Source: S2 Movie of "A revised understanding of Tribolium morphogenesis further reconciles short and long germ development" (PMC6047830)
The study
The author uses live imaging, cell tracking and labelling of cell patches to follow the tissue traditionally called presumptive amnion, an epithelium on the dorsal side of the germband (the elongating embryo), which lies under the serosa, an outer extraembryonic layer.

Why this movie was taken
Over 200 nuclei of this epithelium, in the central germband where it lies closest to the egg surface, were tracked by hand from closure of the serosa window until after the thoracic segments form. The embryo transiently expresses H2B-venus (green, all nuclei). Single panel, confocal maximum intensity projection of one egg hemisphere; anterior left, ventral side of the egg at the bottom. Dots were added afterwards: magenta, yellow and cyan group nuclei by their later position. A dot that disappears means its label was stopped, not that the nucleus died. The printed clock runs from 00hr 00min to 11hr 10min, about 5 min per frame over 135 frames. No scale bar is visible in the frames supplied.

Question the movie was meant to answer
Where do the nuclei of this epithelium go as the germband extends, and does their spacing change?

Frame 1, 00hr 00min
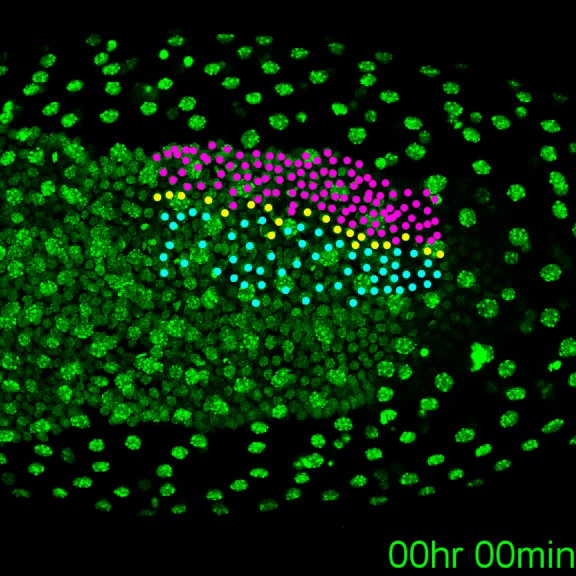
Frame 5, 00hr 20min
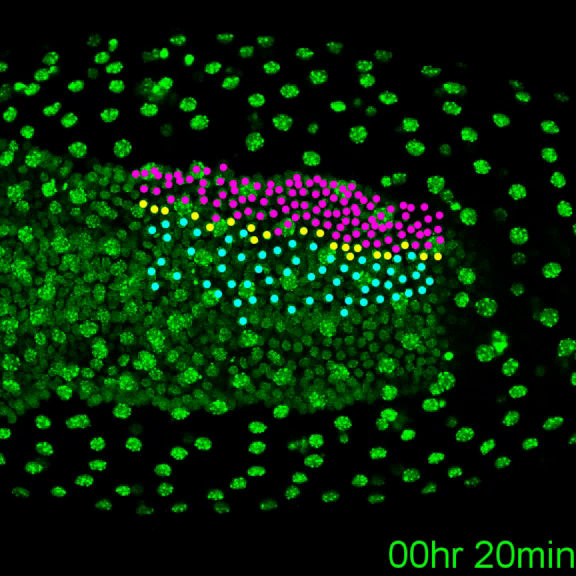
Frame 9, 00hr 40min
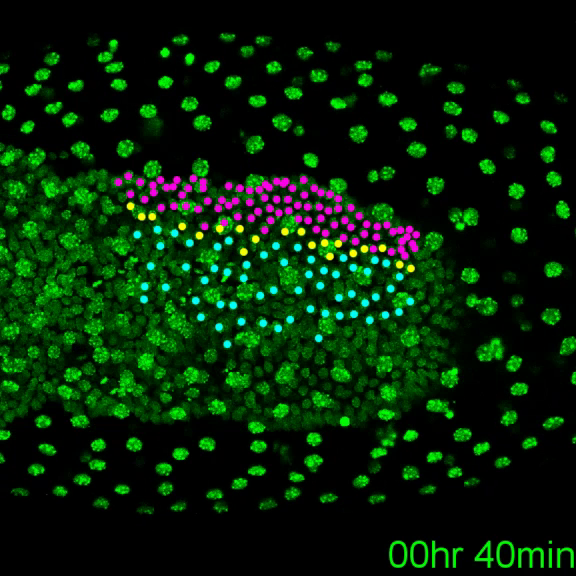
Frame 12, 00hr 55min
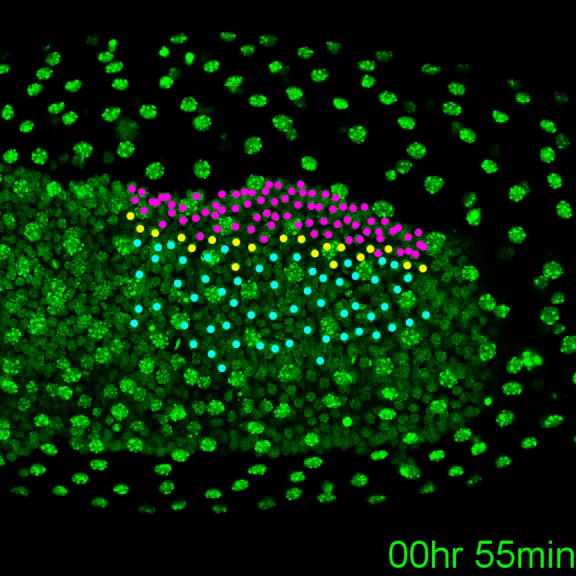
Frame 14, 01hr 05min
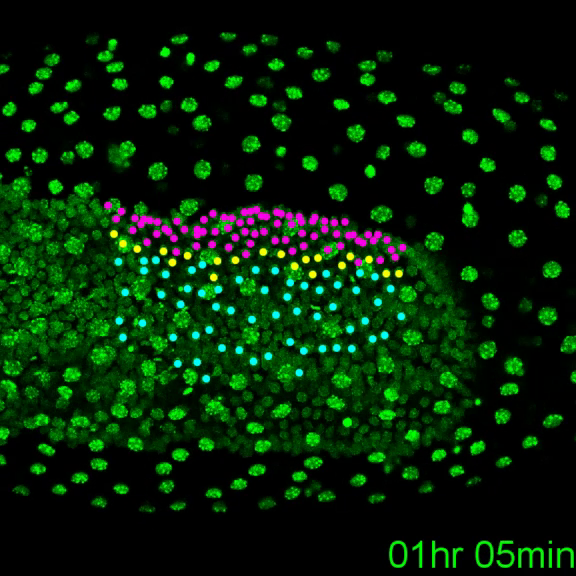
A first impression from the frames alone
Most of the tissue called presumptive amnion leaves the dorsal face, and only a midline minority stays to cover it. Frames: roughly 120 magenta labels occupy most of the tracked sheet at the start. They are lost stepwise at a rim that is continually refilled from behind, first by yellow nuclei and locally by cyan ones, until only yellow rim nuclei and spread cyan nuclei remain. Flow continues toward a paused rim (about 09:05-10:05), and opposed movements at the rim (05:30-06:20) do not fit a uniform roll. Companion tracking in the notes puts outer nuclei inside the rim from about 01:05. Inference: the margin works like a conveyor, so the traditional name would misassign most of this tissue, which is probably lateral ectoderm. Groups were assigned by later position, and no nucleus is seen beyond the edge in this movie.

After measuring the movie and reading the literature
Most supposed beetle amnion cells join the embryo
In one filmed beetle embryo, about 110 of 189 counted cells in the sheet long called the amnion leave over its side edge to join the body while about 59 stay and spread out, which is exactly what the source paper reports.

This movie cannot by itself show where nuclei go: labels stop at the rim by design, colours were assigned in hindsight, and depth is lost in projection. No movie here tests cell identity or mechanism. With those limits stated, the first reader is right, and the finding is the headline of the source paper.

The sheet over the dorsal face of the Tribolium germband was long called presumptive amnion. Of 189 labels counted at the start, about 110 are magenta and lost at the rim, half by 85 min and all by 665-670 min; about 20 are yellow, the edge group; about 59 are cyan and stay. Of the cyan, 53 could be followed to the end. Their hull grows 3.6-fold, with a stretch of about 2.75x across the band and 1.29x along it, on an assumed cylinder.

Companion data fill the gap. In S3, the same embryo with labels kept on, all seven outer colours end at or inside the rim in inverted order (rank correlation -0.96), several with daughters. Of five cyan nuclei, three end clear of that group, one at the rim, and one overlies it in projection. In S5, an independent embryo, converted label within 15 px of the edge rises from 1% to 62% and moves inward in section, though its mean depth stays short of the magenta median. Sections in Figs 2 and 3 agree.

The germband also rotates, by more than 100 px beneath a still serosa. Rotation is known in this beetle and overlaps the early loss, but it cannot stretch the sheet.

Three details of the reader's argument fail or weaken. The opposed movements at 05:30-06:20 match a tilt of the whole margin, 0.062 against 0.060, so they do not argue against rolling. The paused rim is only slow, 4-7 px while nearby nuclei move 15-17 px. Cyan refilling involves 0-1 of 59 nuclei at any sampled time.

The paper states the finding in abstract and results, renames the tissue, describes departing cells as dorsal and dorsolateral ectoderm, and maps true amnion to about 8% and 6% of the blastoderm circumference at two levels. Clone figures and schematics repeat it. The paper itself says degeneration of the remaining tissue is unproven.

Verdict: observation confirmed for one side of the central germband in one embryo; interpretation supported by the paper's other data; nothing new beyond descriptive numbers.

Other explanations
1. Rigid rolling or rotation alone (2%). For: yellow and cyan shift about 110-120 px ventrally at 01:05-02:35 while the serosa moves under 1 px, overlapping much early loss. Against: the sheet stretches 2.75x, the rim is mid-egg rather than at the optical limb. Order inversion by itself would also fit rolling of a folded sheet, so it does not separate these two; the stretch does.
2. Stopped tracks mimic loss (about 1%). For: labels stop by design. Against: S3 keeps them on; S5 needs no tracking.
3. Death or delamination at the rim (about 1%). For: the paper mentions several apoptotic nuclei. Against: all seven S3 outer colours persist, several with daughters. The fate of each of the 110 magenta nuclei was not checked.
4. A separate opposed flow at the rim (5%, may coexist). Against: rim and yellow tilt alike.

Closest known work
PMC6047830 (opened): the source and nearest paper; same embryo, same claim, same conclusion, plus photoconversion and serpent. Left as new: only a loss curve, a stretch value and the tilt correction. PMC4786423 (passages opened): 59% of 69 Tribolium embryos rotate relative to the serosa in early germband extension, matching the bulk shift; the passages read do not report flow from the amnion side into the embryo. PMC9574626 (passages opened): later review listing the source. Seen only as search listings, not opened: PMC8051952, PMC3828757, PMC11274815, PMC13569860.

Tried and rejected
Rigid rotation as sole cause (stretch). Stage drift (serosa 2.1 px or less per window). Repeated frames (minimum difference 4.5). 'Opposed rim movements' as special flow (rim tilts equally). General cyan refilling of the rim (0-1 of 59). A count of cyan within 15 px of the thresholded rim gave 0 at all times but is uninformative, because that rim lies outside the visible edge. A test of S3 cyan order is uninformative, because I sorted positions rather than tracking identity. S5 section depth as proof of full crossing: came out short (36 against a 41 px median).

